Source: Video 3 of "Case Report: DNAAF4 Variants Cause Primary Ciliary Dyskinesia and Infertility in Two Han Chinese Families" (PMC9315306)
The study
The authors examine two Han Chinese patients with a clinical diagnosis of primary ciliary dyskinesia (PCD), each homozygous for a variant in DNAAF4, a gene involved in preassembly of the dynein motor complexes of cilia and flagella. They compare patients' respiratory cilia (and sperm from the male patient) with normal controls.

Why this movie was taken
It is part of the high-speed microscopy of ciliary motion. Nasal brush biopsy strips of ciliated epithelium were suspended in Medium 199 and imaged live at room temperature, unstained, on an upright microscope with a 40x objective, at 500 frames per second. Single greyscale panel; no fluorescent marker, printed clock or scale bar. The file has 2000 frames. The file has no descriptive caption: by order it is probably proband 2 (37-year-old woman, c.733C>T, p.Arg245*), but proband 1 (c.988C>T, p.Arg330Trp) or the control cannot be excluded.

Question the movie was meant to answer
Do the cilia along the epithelial edge move, and if so where and how?

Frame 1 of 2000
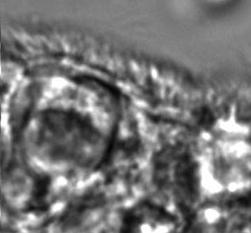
This is the living edge of a nasal epithelial strip, where multiciliated cells carry a dense fringe of motile cilia facing the medium. Each cilium grows from a basal body docked beneath the apical membrane, and the paired refractile line under the fringe probably marks this apical zone. The large rounded profile beneath is probably a swollen cell or its nucleus; without a stain I can't tell which.

In a healthy cilium, outer and inner dynein arms slide neighbouring microtubule doublets, and the axoneme turns that sliding into a forward stroke and a recovery stroke. Neighbouring cilia coordinate to move mucus. DNAAF4 works earlier, in the cytoplasm, helping chaperones assemble dynein arms before they are delivered to the axoneme. Known DNAAF4 defects leave cilia that form but lack arms, so they stay still or barely move. At 500 frames per second, a normal beat of several hertz would span dozens of frames, so the recording can separate beating from stillness or passive drift.

Here the cells have built cilia: the fringe is continuous along most of the edge, with individual shafts or tufts leaning in somewhat different directions. Ciliary growth has therefore not failed outright, but one frame cannot show whether the motors work.

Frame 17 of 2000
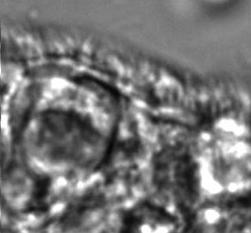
The cilia are moving: over these few frames the shafts change lean and curvature while their anchoring apical membrane and the cell bodies below stay put. Above the large rounded profile, shafts that became long, curved and tilted back to one side now stand shorter, with some tufts upright or tilted the other way. The tuft next along the edge has become arched. Drift of the strip would carry cell and cilia together, so this is bending of the shafts themselves, probably by dynein-driven doublet sliding, though neighbours' flow could push some passively.

That argues against complete immotility here, and suggests either residual motor function or a control sample. Adjacent tufts bend differently, which could be a normal phase lag along a wave or poor coordination; no full cycle has been seen yet. With repeated frames in the file, the interval may be about 8 to 32 ms, so my earlier frame count per beat is unreliable.

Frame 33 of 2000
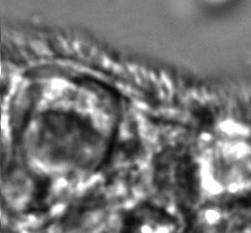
The cilia now look organised as well as motile: the change of posture passes from one tuft to the next. Above the rounded profile, short, upright or splayed tufts lengthen and lean back to one side, first at the end far from the arched tuft, then progressively toward it. By the end the arch itself has opened into parallel shafts with the same lean. The apical membrane stays still, so the axonemes are bending.

This sequential lag resembles a metachronal wave, in which flow couples dynein-driven neighbours, and it weakens my suggestion of poor coordination. The lean returns toward the posture seen before frame 17, so most of a back-and-forth cycle has probably occurred. Squeezing that into 16 ms would mean about 60 Hz, implausible for airway cilia, so the longer time estimate fits better. Such broad bending is unexpected if dynein arms are severely depleted; a control or substantial residual function remains possible, and one pass cannot show a normal stroke.

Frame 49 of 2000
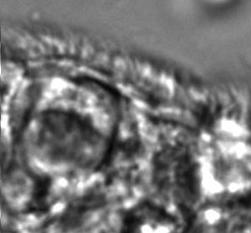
The cilia have begun another bending cycle, so the motion now looks repetitive, as expected from dynein-driven beating. Above the rounded profile, leaning shafts first rise and fan out, then end as short, blunt, mostly upright tufts. The next tuft still leans back while they rise and becomes compact and arched only near the end. The delay looks similar to the last one and would fit a metachronal wave, but two passes cannot show that the lag is fixed: neighbouring tufts that beat at different rates could also fall into this order by chance. The apical membrane barely moves beneath it.

The final posture resembles the one described at frame 17, so these cilia have taken roughly 32 file frames over this beat. If each file frame represents 2 ms, this is roughly 15 Hz, within the spread reported for healthy nasal cilia at room temperature, 12 ± 3 Hz (PMC8305583), but tentative because of the repeats. The rising shafts may be in the forward stroke, and the shortened ones may be sweeping out of the focal plane in recovery; a side view cannot confirm this. Such repeated bending remains unexpected if most dynein arms are missing.

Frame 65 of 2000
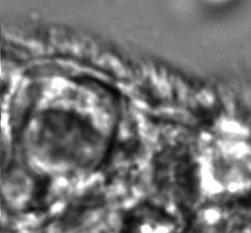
Cilia on both sides of the dark cell boundary are beating, each tuft in its own phase. The cilia at the far end of the rounded profile lengthen and lean back until they lie almost along the surface. The arched tuft at the shoulder stays compact through most of the interval and opens late into separate, leaning shafts. As it opens, the cilia beyond it, over the dark cell boundary, draw together into a short, blunt tuft, as the arched one did earlier. The apical membranes below stay put.

This could be a wave passing from one cell to the next through the fluid, but one passage does not show it. The cilia beyond the boundary repeat about every 32 file frames, whereas those at the shoulder take about 40, so the two cells cannot hold a fixed phase and will slip in and out of this order. Cilia a few shafts apart do bend together, so coupling is probably short-range, through flow within a tuft. The rate in hertz remains uncertain. Repeated bending makes passive drift unlikely and still points to working dynein, but cannot establish normal arm number or stroke shape.

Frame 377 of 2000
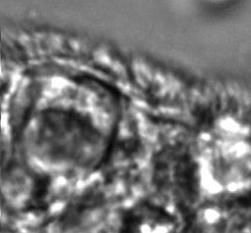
The epithelium is still beating, after some eleven further beats over the rounded profile and six to eight at its near edge and shoulder: neighbouring patches keep different rhythms, about 28 file frames over the profile, about 50 at its near edge, about 40 at the shoulder and about 32 beyond the dark cell boundary. The fringe has kept its length and cover, and the apical membrane and cell bodies below look unchanged, so this is neither a brief twitch nor drift of a detaching strip. Continued bending suggests the cells are supplying the axonemes with enough ATP.

The tuft at the shoulder is gathered near the start, opens into separate leaning shafts, arches again about 30 file frames later and then reopens. That is rather more than one beat, a little faster than its average, and shafts differ between passes, probably because cilia move through the focal plane. Cilia over the profile and beyond the boundary also keep changing posture, so no clearly silent patch stands out along this edge.

Sustained, repeating motion still points to working dynein. It could come from a control or from residual function; beat amplitude and arm number remain unmeasured, and the rate in hertz depends on the uncertain timing.

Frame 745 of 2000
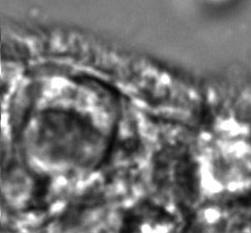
The epithelium is still beating and looks structurally unchanged: the fringe keeps its length and cover, and the apical membrane and cell bodies have not shifted, so the axonemes are still powered and anchored. At the shoulder and near edge of the rounded profile, the arched tuft opens into long, parallel, leaning shafts and then gathers again about 48 file frames after it last formed. Cilia over the profile also lean back and rise, but on a shorter interval of about 28 file frames.

The cells have not slowed; rather, each patch keeps its own rhythm, with roughly 28 file frames over the profile, 44 to 48 at its near edge and shoulder, and 32 beyond the dark cell boundary. At 2 ms per file frame these would be about 18, 10 to 11 and 16 Hz, spread around the rate reported for healthy nasal cilia at room temperature (PMC8305583). Patches with different rates cannot form one continuous wave along the whole edge, although close neighbours do bend together. Cells may differ in energy supply, calcium or mechanical load; the movie does not report which. Broad, sustained bending still favours working dynein, but its arm content is unknown.

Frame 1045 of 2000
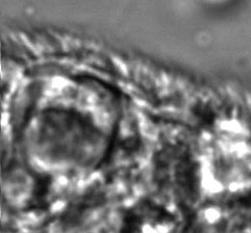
The epithelium is in the same working state as before, with its fringe at the same length and cover and its apical membrane and cell bodies in place. In the latest beat, cilia over the near edge of the rounded profile curl and the shoulder tuft gathers into its arch; by the end the profile cilia lean back in long shafts while the arch is starting to open.

The arch, after flattening and opening, reforms about 48 to 56 file frames later. This fits the slower rhythm of the near edge and shoulder, although calibration in hertz is still uncertain.

The medium is moving too. A rounded particle has come into view beyond the dark cell boundary since the last note and has edged toward the rounded profile while rising away from the fringe. Within a single beat it mostly swings back and forth, so its net drift is small compared with its oscillation. That is what reversing strokes at some distance above a ciliated surface would produce: each beat pushes fluid both ways, with a slight surplus in one direction. One distant particle cannot yet separate this from a background current. Repeated bending still implies working dynein, but its source could be residual function or a control.

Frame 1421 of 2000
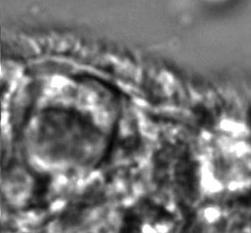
Beating is now visibly moving material along the epithelium. A thin, faint strand came into view beyond the dark cell boundary, just above the cilia, and has travelled past the shoulder to the near edge of the rounded profile, about three fringe-heights, tilting and swinging as it went. A rounded particle farther out moved the same way more slowly, and also away from the surface. Material closest to the cilia travelled fastest, as expected if the cilia drive the flow, and it went the way the long shafts mostly lean. A background current cannot be excluded, but would not by itself explain the faster movement next to the fringe. The strand is not an anchored cilium, because it travelled; mucus or a shed fragment fits better.

The cilia show no visible loss of cover, length or range of bending, and the apical membrane and cell bodies are unchanged. Cilia over the rounded profile lean back in long shafts, then stand shorter and more upright. Those at the profile's near edge curl into an arch that loosens and reforms about 48 file frames later, as before. Sustained bending with net movement of material implies working dynein, from a control or residual function.

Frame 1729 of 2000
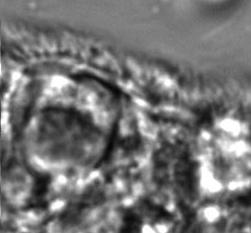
The epithelium remains in the same beating state, with no visible loss of cilia or cell integrity. Cilia at the near edge of the rounded profile form a clear arch, open into long, leaning shafts, then arch again about 48 file frames after the first. That repeats the interval seen last time in the same patch, so this group keeps a fairly steady average rhythm, slower than the cilia over the profile.

The first strand has gone out of sight over the rounded profile. A second one has entered from beyond the dark cell boundary, turned as it moved toward the profile, and now lies well out in the medium, hardly shifting during a beat. Two strands and a particle have therefore all moved the same way along the edge, and they slow where they lie far from the cilia. This favours net transport driven by the beat, although a background current could contribute.

Sustained beating with transport is hard to reconcile with a homozygous p.Arg245* stop: in another patient with a homozygous DNAAF4 stop, respiratory cilia lacked dynein arms and were immotile (PMC7909641). A control would fit most easily, but motion alone cannot identify the sample.

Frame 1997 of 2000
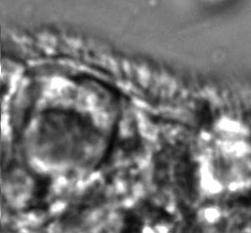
The epithelium ends the recording still beating, with its ciliary cover and the apical membrane and cell bodies below unchanged. At the near edge of the rounded profile, cilia curl into a clear arch, open and lean back, then gather into a similar but blunter tuft about 32 file frames later. This single beat is shorter than the patch's average, which stays near 48, so beats vary or different cilia enter focus. At the shoulder, shafts tilt one way and then the other, and cilia beyond the dark cell boundary also keep changing posture.

The second strand, far from the fringe, has faded and crept only slightly toward the profile, while a new rounded particle has appeared beyond the shoulder and is drifting the same way and outward. Transport therefore continues, weakly at this distance.

Cilia bend repeatedly in every part of this edge that can be followed, probably driven by functional dynein. In the study's two other recordings the fringes stay almost still apart from one slowly shifting tuft. With two patients and one normal comparison, this sample is most likely the control; that is an inference, since none of the recordings is labelled. Stroke shape and arm content remain unmeasured.

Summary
Multiciliated nasal cells anchor motile cilia at their apical membrane. Axonemal dyneins use ATP to slide microtubule doublets and bend each cilium, and DNAAF4 helps assemble those dyneins in the cytoplasm beforehand. Here, tufts repeatedly stood up or arched, then opened and leaned back. This was clear by frames 17–33, repeated by frame 49, and continued to frame 1997. The membrane and ciliary cover stay put, so the cilia are bending rather than the strip drifting.

Each patch kept its own average rhythm throughout: about 28 file frames over the rounded profile, 48 at its near edge, 40–44 at its shoulder and 32 beyond the dark cell boundary. At 2 ms per file frame, that is roughly 18, 10, 12 and 16 Hz, around the 12 ± 3 Hz reported for healthy nasal cilia at room temperature (PMC8305583). Repeated frames make these values provisional; counting only distinct frames at 2 ms would give an impossible 40–70 Hz. The kymograph, sampled beside the profile, shows no long pause or decline. Two strands and rounded particles in the medium swung with the beat but advanced together toward the profile. Functional dynein probably drives this motion, although its amount is unknown.

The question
The cilia move, everywhere along this edge that could be followed: over the rounded profile, at its near edge and shoulder, and beyond the dark cell boundary. Frames 17–65 show the bending best; frames 377–1997 and the kymograph show that it persists, and frames 1105–1500 show a strand carried along the edge. The motion is repeated, broad bending, shared by close neighbours but not locked in phase along the whole edge.

The movie answers "whether" and "where" clearly, but "how" only partly: stroke shape and true frequency remain unproven. Complete immotility is excluded for this edge. The study's two other recordings show fringes that hardly move, apart from one slowly shifting tuft. With two patients and one normal comparison, this recording is therefore most likely the control rather than proband 2. That is inferred from the contrast, as none of the recordings is labelled.

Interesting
1. Neighbouring patches beat at different rates (28 to 48 file frames, steady across the movie), yet cilia close together bend together. Coupling seems to act over short distances, so the wave that appeared to cross the cell boundary near frame 65 was probably a passing coincidence. I am fairly sure of the rates, less of their cause, which could be cell-to-cell differences in calcium, ATP or load. Test: map rate and phase along several edges, with calcium imaging and altered medium viscosity.

2. Material is transported while oscillating. A strand near the cilia travelled about three fringe-heights in roughly 300 file frames (around 1105–1421), whereas a particle farther out moved about half that in 600 (around 845–1445), in the direction the long shafts lean. The beat probably drives this flow, but a background current is possible and tracers are few. Confidence is moderate. Test: track added beads at set heights, before and after stopping the cilia.

3. The contrast with the two nearly still recordings is what a loss of dynein preassembly predicts: cilia grow but do not beat. Confidence in the contrast is high, in the sample labels moderate. Test: unblind the recordings and stain the same cells for outer- and inner-arm dyneins.

